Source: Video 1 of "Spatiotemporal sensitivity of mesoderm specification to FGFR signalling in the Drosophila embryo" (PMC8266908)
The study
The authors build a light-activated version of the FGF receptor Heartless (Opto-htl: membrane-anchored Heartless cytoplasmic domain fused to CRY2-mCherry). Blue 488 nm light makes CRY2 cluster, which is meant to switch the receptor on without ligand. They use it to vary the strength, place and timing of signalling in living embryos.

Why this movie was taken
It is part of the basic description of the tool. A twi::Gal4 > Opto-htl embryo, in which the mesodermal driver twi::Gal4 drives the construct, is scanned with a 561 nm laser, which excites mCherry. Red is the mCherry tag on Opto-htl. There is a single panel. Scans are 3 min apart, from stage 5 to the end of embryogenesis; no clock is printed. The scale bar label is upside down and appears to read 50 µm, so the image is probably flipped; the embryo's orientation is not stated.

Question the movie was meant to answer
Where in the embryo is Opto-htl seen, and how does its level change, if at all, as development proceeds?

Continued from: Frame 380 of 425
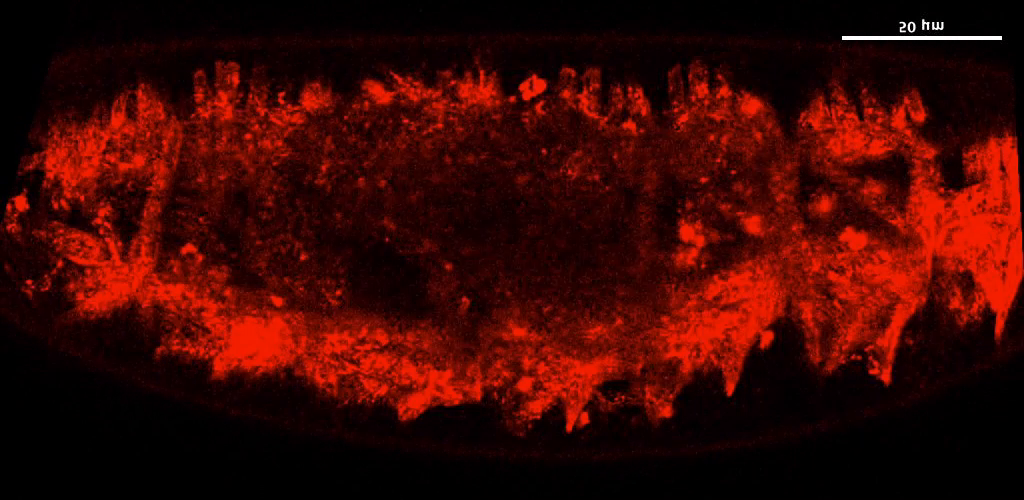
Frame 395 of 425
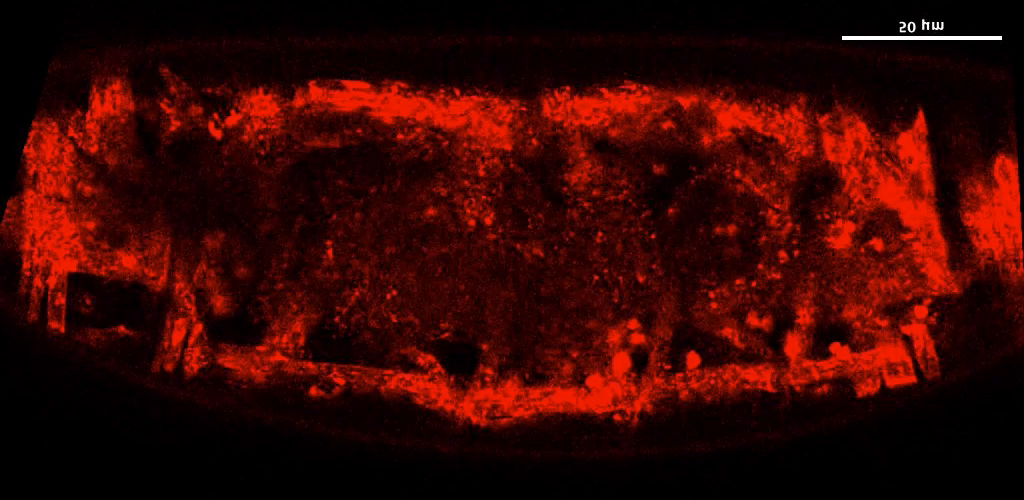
The late embryo keeps alternating among body postures, probably through bouts of muscle contraction that roll and bend it inside a shell that stays put. Five successive scans, about 11 min apart at the nominal rate, show five postures, so neither the speed of change nor the time in each is known. The ventral muscle fields of frame 380 give way to a thin lengthwise band by frame 385, and return at frame 393 in a similar form. By frame 395 the thin band is back, opposite a straight dorsal band. Bending probably adds to rolling, since the dorsal wall dips about 15–20 µm at mid-body in frames 385–387 and straightens by frame 395.

The segment-border strap near the tail stays within a few micrometres lengthwise, yet appears about 50 µm long at frame 385, 75–80 µm at 390 and 55 µm, oblique, at 395. Contraction or partial exposure could explain this.

At frame 393, a rosette about 8 µm wide, made of 2–3 µm bright granules, fits a cargo-filled macrophage, though fat body remains possible. Opto-htl persists in muscle, without a trend separable from posture.

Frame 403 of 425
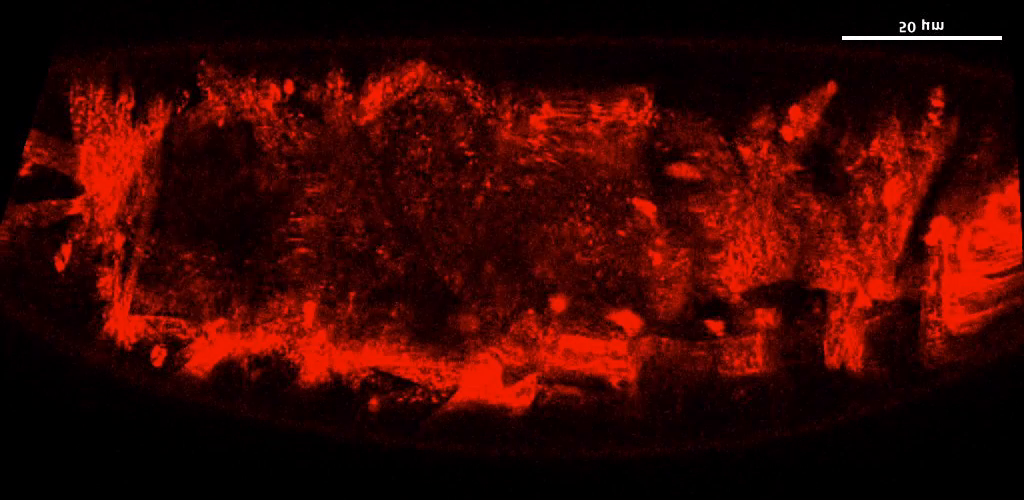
The late embryo is still moving its muscular body wall inside a stationary shell, with two more changes of posture in two successive scans. At frame 399 ventral muscle forms a continuous fibrous arc with only a few short ventral points, and a dorsoventral fibre bundle about 60 µm long stands near the tail. At frame 403 lengthwise fibres replace that bundle, while a tall set of dorsoventral fibres fills the head end.

Bending or uneven contraction probably accompanies rolling: the dorsal wall humps outward mid-body, and the oblique tail strap now tilts the opposite way. Short ventral straps there sit about 27 µm apart, closer than the usual 42 µm, which could mean shortened segments or several fibres per segment. A straight-ended dorsal block about 45 µm long fits a muscle spanning one segment.

Opto-htl remains strong in muscle, with no separable trend.

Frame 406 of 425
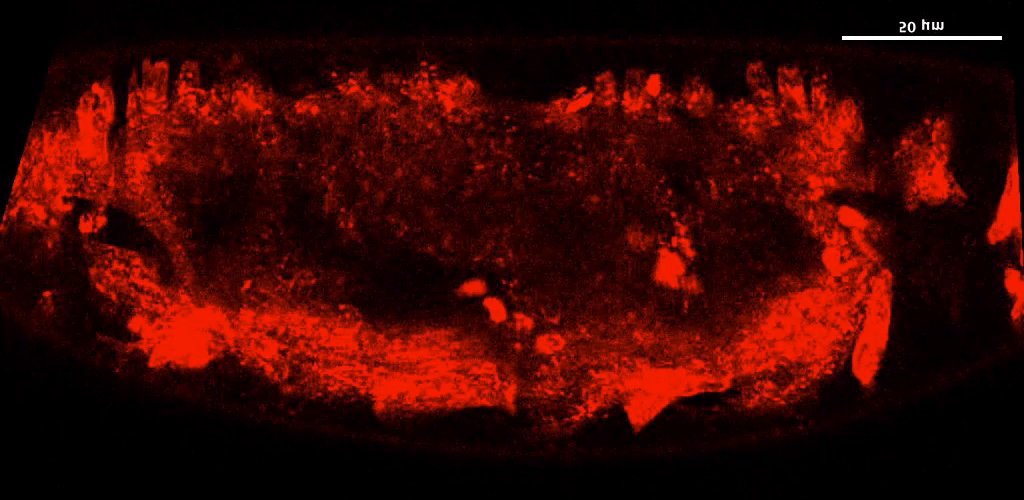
The late embryo has probably made another twitch or roll inside its stationary shell, bringing a different set of body-wall muscles into the plane. Frames 403–405 are essentially one repeated scan, so the single step at frame 406 gives two postures but no speed or sequence.

Mid-body ventral muscle becomes a broad, streaked layer with pointed tips about 40 µm apart, close to one segment. Groups of three or four short parallel fibres reappear along the dorsal edge, the two nearer the tail about 43 µm apart. This repeats the frame 380 pairing, supporting lateral transverse muscles and rolling about the long axis.

Rolling is probably not all: the dorsal hump is gone, the muscle layer curves dorsally at both ends, and near the tail a 30 µm stretch nearly empty of Opto-htl replaces the lengthwise fibres and short straps. Bending, local shortening or depth could explain this.

Blobs are rearranged beyond matching. Opto-htl remains strong in muscle, and its ventral gain and tail loss follow posture.

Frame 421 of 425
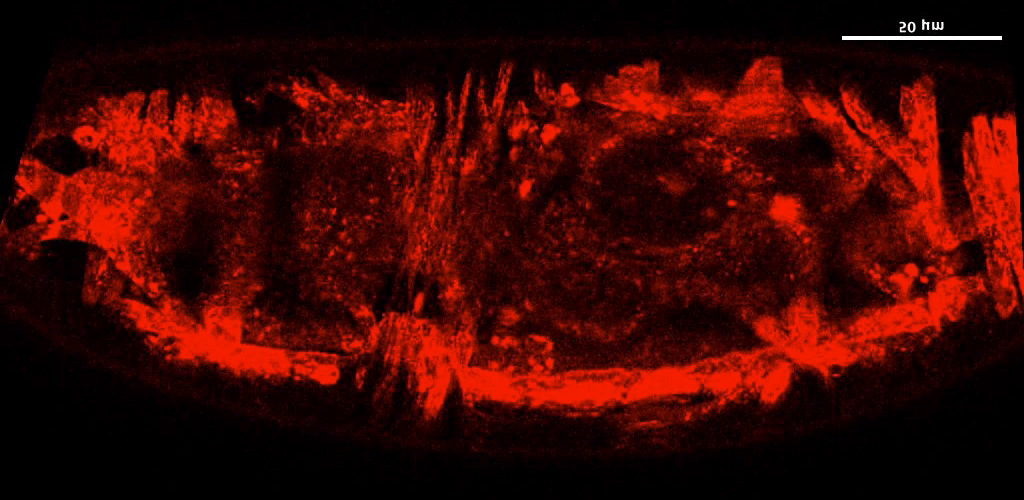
The late embryo is still moving its muscles inside a stationary shell, with at least four posture changes and no hatching visible. The body returns to familiar states. The broad, pointed ventral muscle layer of frame 406 is replaced by frame 411 and largely back at frame 416, then gives way to thin dorsal and ventral bands at 419.

The tail and mid-body change partly independently. At frame 421 an oblique tail fibre again meets a dorsoventral one in a V, almost as at 411, but the scalloped mid-body ventral edge is now a smoother lengthwise band. Regional contraction or bending, as well as rolling, would explain this.

A streaked dorsoventral band about 100 µm tall also crosses the mid-body and interrupts the ventral band. It could be transverse muscle drawn into the plane, but movement during the scan could produce it too.

Opto-htl remains strong in whichever muscles are sampled, so the tool persists very late, without a separable trend in level.

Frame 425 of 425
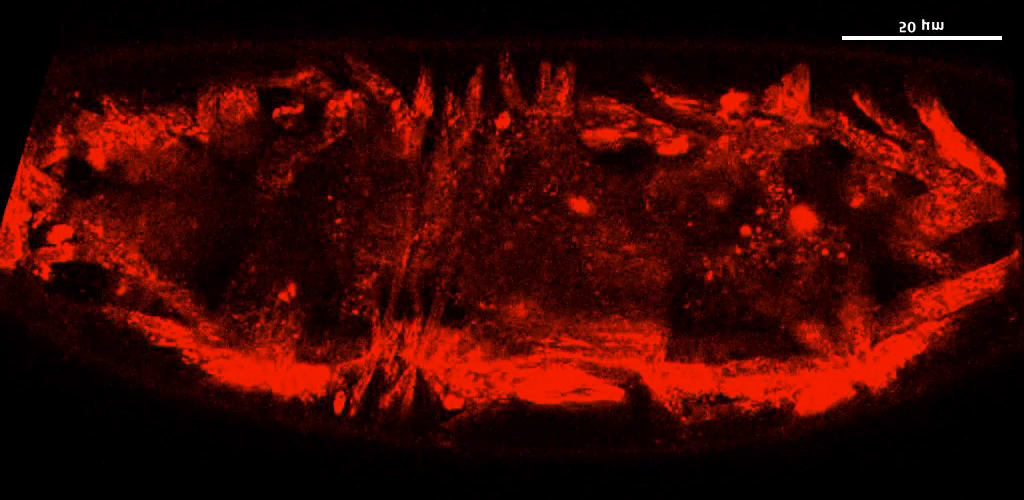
The late embryo makes at least one more change of posture and is still inside its shell when the movie ends, so hatching is not seen. The tail changes most: the V of oblique and dorsoventral fibres gives way to a short oblique dorsal fibre and a lengthwise ventral muscle band reaching the tail end. Contraction, bending or rolling could do this.

At mid-body, the dorsoventral band stays within several micrometres and still spans about 100 µm, now as thinner fibres fanning out where they cross ventral muscle. Its persistence in a different scan supports transverse muscle and weakens my suggestion of a movement artefact. The ventral band is also less interrupted there.

Opto-htl remains strong in muscle. Across the movie, it rises from background to weak signal in segmental mesoderm, then brightens through retraction and muscle formation. Even after movement begins it keeps creeping up: among scans showing similar ventral muscle views, the brightest tissue gains about 20% after frame 328, although the brightest pixels are clipped and the ventral shell glow falls. Further accumulation or muscle compaction could cause this. That shows lasting tool presence, not receptor activity.

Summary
Twist-driven Gal4 places Opto-htl at the membranes of mesodermal cells, so mCherry follows the mesoderm as it becomes muscle. Nominal times assume 3 min per frame; only about 114 scans are distinct, one per 11 min or so, which limits timing and hides posture durations. Signal emerges from background at about 1.2–1.5 h (frames 24–31), probably after invagination. At about 3.2 h (frame 65), weak signal fills segmental blocks. From about frame 73 to frame 114 (5.7 h), germ-band retraction carries these headward and closes them from about 49 to 27 µm apart, while presumed dorsal germ-band mesoderm travels to the tail. By 8.9 h (frame 178), mesoderm spreads dorsally, probably with dorsal closure. By 11.1 h, a dorsal strip separates from the lateral wall; by 13.4 h (frame 268), fibres taper toward segment borders and the front trunk lengthens, probably with head involution. The first large posture jump comes at frame 286 (14.3 h, about 16.5 h after egg laying), near the known start of movement at about 16 h (PMC11175612). Distinct muscle groups then change posture repeatedly, as twitching and rolling would cause, to 21 h (frame 425) without visible hatching. Retraction and closure are largely driven by unlabelled tissues, so much mesodermal movement may be passive.

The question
Opto-htl is seen in segmental mesoderm (frame 65), then in columns and dorsal mesoderm (frame 178), and later mainly in body-wall muscle (frames 320, 395 and 425), plus unidentified bright blobs. Its signal in labelled tissue rises about 11-fold from frame 65 to frame 268, with a near-plateau around frames 136–159, while the shell rim stays roughly constant or fades. A slower rise of about 20% follows in comparable ventral views after frame 328, so posture alone does not explain it. The movie therefore answers where, and shows a level that rises and lasts. The true size of the rise is uncertain, because depth, cell packing, muscle compaction and late clipping confound it. Heart and gut muscle are not securely identified. Presence does not show receptor activity.

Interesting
1. Opto-htl remains strong, and still rises, in late muscle, although twist transcription is known to decline in most mesoderm. Gal4 or the fusion protein may be long-lived. Persistence is certain, its cause unknown. Compare Gal4 and Opto-htl transcripts with protein, or follow photoconverted Opto-htl.

2. Bright spots accumulate from about frame 163, and larger granular blobs appear later, rearranging between postures. They could be macrophages that ate Opto-htl-rich debris, or lysosomes or fat-body inclusions. Macrophages are plausible, with moderate-to-low confidence. Add a macrophage marker and a lysosomal dye; CRY2 lacking clustering ability would test aggregation.

3. Body-wall muscle forms organised, apparently active groups despite carrying Opto-htl. In the companion dark movie, nearly all of 20 embryos of this genotype hatch, from about 18.4 h to after 21 h, whereas none of the blue-lit embryos in its partner movie hatches by 30 h. Dark-state activity is therefore probably too low to block development. This embryo ends within the later part of the dark hatching window, so its failure to hatch on film is not evidence of a defect. Finer normality is untested: compare muscle and heart-precursor counts and phosphorylated ERK with control embryos, kept dark or scanned at 561 nm. Faster imaging with a tendon marker would separate contraction from rolling.

